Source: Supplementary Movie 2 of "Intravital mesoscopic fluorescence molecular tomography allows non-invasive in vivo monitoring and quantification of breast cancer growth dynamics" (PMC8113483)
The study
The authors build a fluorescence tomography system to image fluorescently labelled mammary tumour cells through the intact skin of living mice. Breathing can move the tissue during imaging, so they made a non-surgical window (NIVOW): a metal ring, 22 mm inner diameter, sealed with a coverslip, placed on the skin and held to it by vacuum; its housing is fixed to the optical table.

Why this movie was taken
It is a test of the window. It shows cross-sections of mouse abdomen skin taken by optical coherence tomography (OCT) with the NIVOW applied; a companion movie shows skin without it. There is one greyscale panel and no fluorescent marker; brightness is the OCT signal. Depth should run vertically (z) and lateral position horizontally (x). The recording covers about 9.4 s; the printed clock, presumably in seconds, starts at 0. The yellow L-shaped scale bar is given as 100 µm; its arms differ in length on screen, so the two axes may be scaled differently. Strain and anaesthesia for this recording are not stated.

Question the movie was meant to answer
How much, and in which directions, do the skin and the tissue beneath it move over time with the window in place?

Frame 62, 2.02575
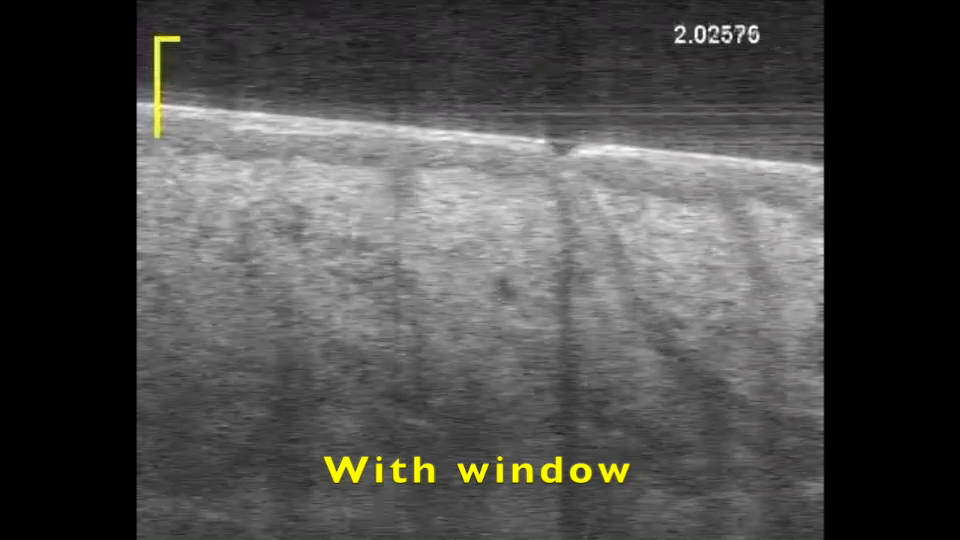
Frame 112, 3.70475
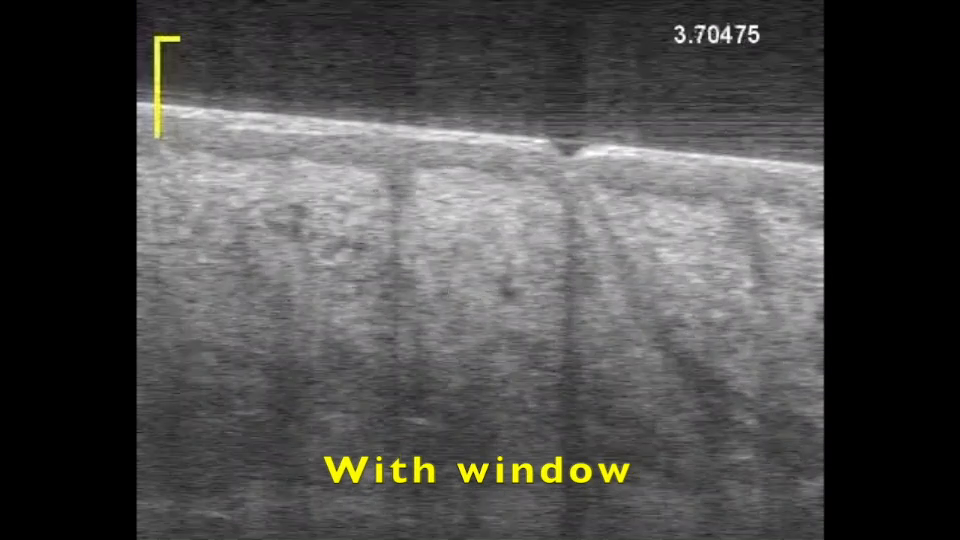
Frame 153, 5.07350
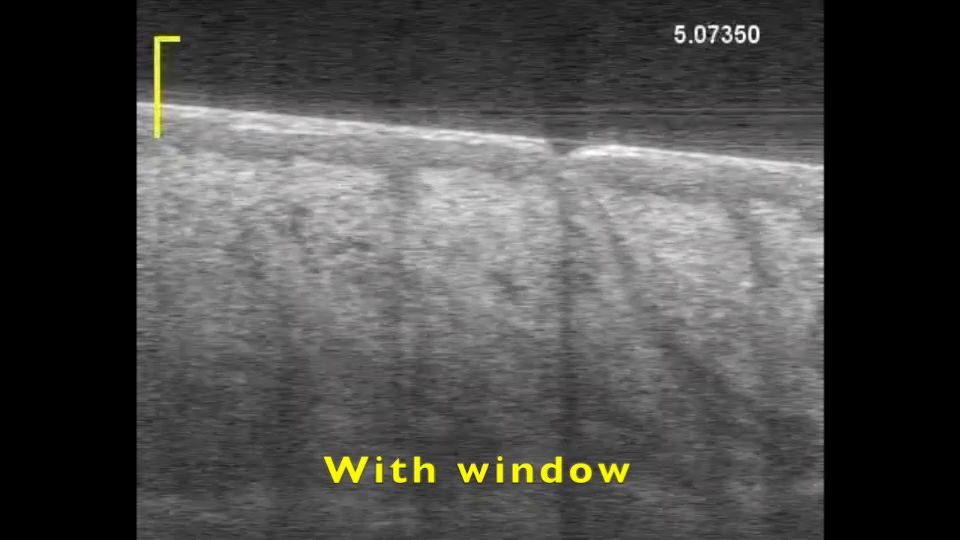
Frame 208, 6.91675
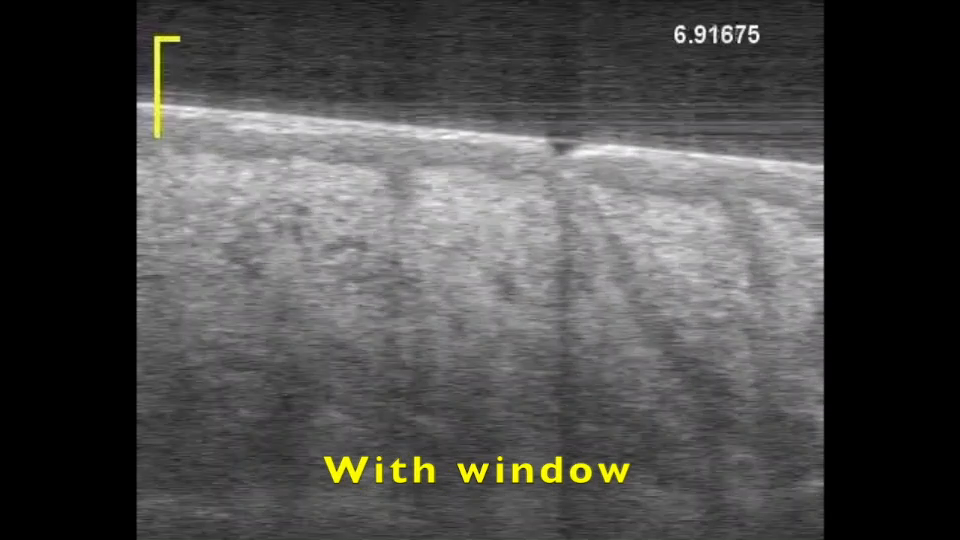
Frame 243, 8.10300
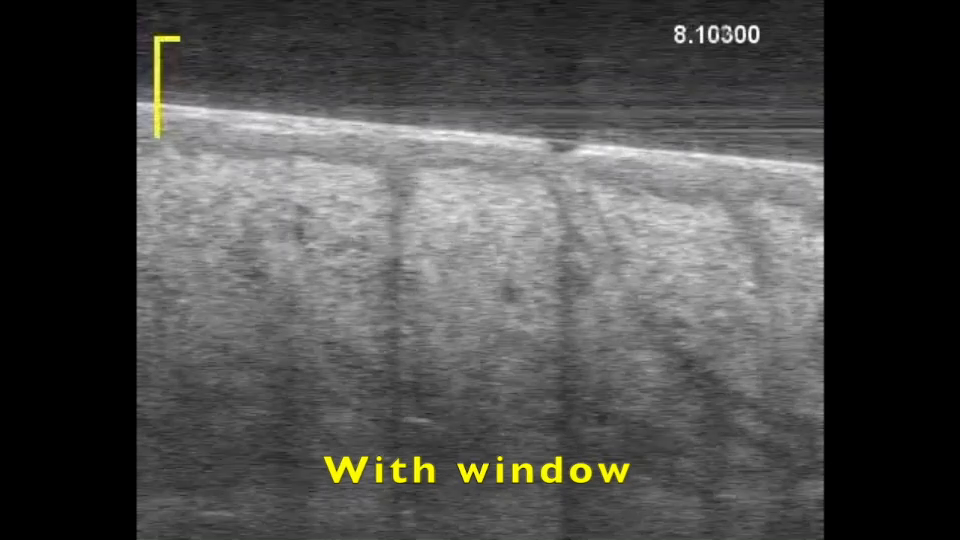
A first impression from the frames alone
Rhythm near 0.44 s stays clock-like while the probable breaths speed up, which points to the window, its vacuum or the instrument. Seen in the notes' timings: the column's dark phases run from about 0.9 to 7.95 s in 16 cycles averaging 0.44 s. Individual phases stray by less than about 0.1 s and then realign. Over the same time the lifts shorten from about 1.1 to 0.9 s. A period that holds while breathing changes behaves like a machine rather than a harmonic of breathing. Established elsewhere: the mouse heart under anaesthesia usually beats faster than this. The companion without the window shows no clear 0.44 s return. Inference: the source may come with the window, for example vacuum pump pulsation or a resonance of the ring, pulling the skin slightly across the section without lifting it. Slow rhythmic tissue movement, such as gut contraction beneath the abdominal wall or vasomotion, would be expected to be slower, but cannot be excluded.

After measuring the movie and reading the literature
Slow skin rhythm is aliased fast scan disturbance
The steady 0.44-second flicker in this one skin movie is real in the pixels, but it is a stroboscope-like illusion of a much faster sideways shake or scan error, so it is no evidence of slow tissue movement, and its source (window, pump, table or scanner) is untested.

What is missing comes first: the paper gives no scan direction and there is no pump on/off, phantom or dead-animal recording, so the source of this rhythm is untested. It rests on one movie with the window and one without.

The reader saw a shadow under mouse skin darken every 0.44 s while breaths sped up. That is confirmed. Darkness peaks at 2.24 Hz, keeps that frequency in both halves of the recording and explains about three quarters of the variance within odd or even native frames, against 14% at most in shuffled data. Breath intervals meanwhile shorten from 1.13 to 0.89 s.

It does not show skin moving slowly. Darkness follows small sideways image shifts (r 0.85-0.88). In 31 of 31 tiles these shifts carry 2.24 Hz, but their phase runs through almost a whole cycle across the field, one way in even frames (29 of 30 tile steps) and the other way in odd frames (30 of 30) (slopes with errors). Tissue cannot reverse a wave every 18 ms in step with a frame counter. A beam swept back and forth past a fast disturbance can.

I tested this with synthetic movies passed through the same analysis. A fast disturbance with reversing scans reproduced the opposite slopes (-0.964 and +0.956 cycle at 52.6 Hz; data -0.967 and +0.957). True 2.24 Hz motion gave 0.04 cycle, and one-way scanning gave equal signs. The rhythm is thus most likely an alias of something cycling faster than about 50 Hz. Its frequency stays open: 52.6 Hz fits the slope best but needs a scan filling the whole frame, while the paper states 4.57 ms, which would mean about 217-221 Hz with a slightly too steep slope. The direct fit is equal, and the companion looks scanned one way, which my reading must explain by different settings.

Is the window to blame? The 2.24 Hz line is in 0 of 31 tiles without it, but 30 of 31 carry another lateral line at 4.88 Hz. So a lateral disturbance is not confined to the window. "Machine-like" is supported; "vacuum pulling skin slowly" is not.

Fig. 1e plots lateral movement, 12 um peak to peak, without discussing rhythm in the passages found. The fast shift largely cancels across the field, so it should add little to that trace. Reading fast vibration from unsynchronised scans (PMC12447186), warp within frames (PMC6201912) and scanner vibration (PMC9010453) are known. This is an artefact of a known kind.

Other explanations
1. Slow 2.2 Hz pull by vacuum or ring resonance (reader's idea). For: machine-like period; line absent in 0 of 31 companion tiles. Against: simulated slow motion gives slopes of 0.04 cycle against 0.96 in the data. 0.03.
2. Fast vibration specific to pump or ring, aliased. For: 2.24 Hz only with the window. Against: 30 of 31 companion tiles carry their own lateral line without the window. Untested; about 0.2, a subset of the best explanation.
3. Galvo, trigger or table source. Same pixel signature, not separable from 2; about 0.7 together.
4. Heartbeat. The companion's axial 10.18 Hz ripple (median axial trace R2 0.87) could be a fast heart but has no ECG; no 10 Hz line stands out axially in the window movie, and a heart does not complete a cycle within one scan. 0.01.
5. Gut, vasomotion or breathing harmonic: frequency fixed while breaths shorten, phase reverses with frame parity. 0.01.
6. Video resampling or codec alone: explains 2.46 and 4.70 Hz, not 2.24 Hz, which survives native-frame timing. 0.01.
7. 50 Hz mains would appear at 4.79 Hz, not 2.24 Hz (arithmetic).

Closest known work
Nearest: PMC12447186 (passages opened): asynchronous OCT elastography recovers a deliberate fast vibration from raster scans not locked to it, handling the phase offset between B-scans. Same sampling principle; there intended and measured by OCT phase, here accidental and seen as lateral shift.
PMC6201912 (passages opened): motion within raster-scanned OCT/SLO frames warps images so rigid registration is unsuitable. Same kind of error; cause is eye movement.
PMC9010453 (passages opened): galvanometer scanners generate mechanical vibrations and acoustic noise. Makes a scanner source plausible; no OCT or aliasing.
PMC9519743 (search listing only): forward and backward scans misalign in photoacoustic microscopy.
PMC8113483 (source): same movie, 12 um lateral trace, no rhythm.
Left as new: only that this particular movie contains such an artefact. No matching report on vacuum windows in my searches, which were limited.

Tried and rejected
2.46 and 4.70 Hz as separate motions: explained by frame parity. Background and whole-frame brightness as source: no comparable line. First companion axial phase slopes spoiled by bad surface tracking, redone on good columns. Fixing true frequency by scan-duration fit: undecided. Column-only simulation: not discriminating by R2, replaced by the tile simulation. That the vibration makes up much of the paper's 12 um: not supported, because it mostly cancels across the field. Mains, codec, heart and breathing harmonics: see rivals.

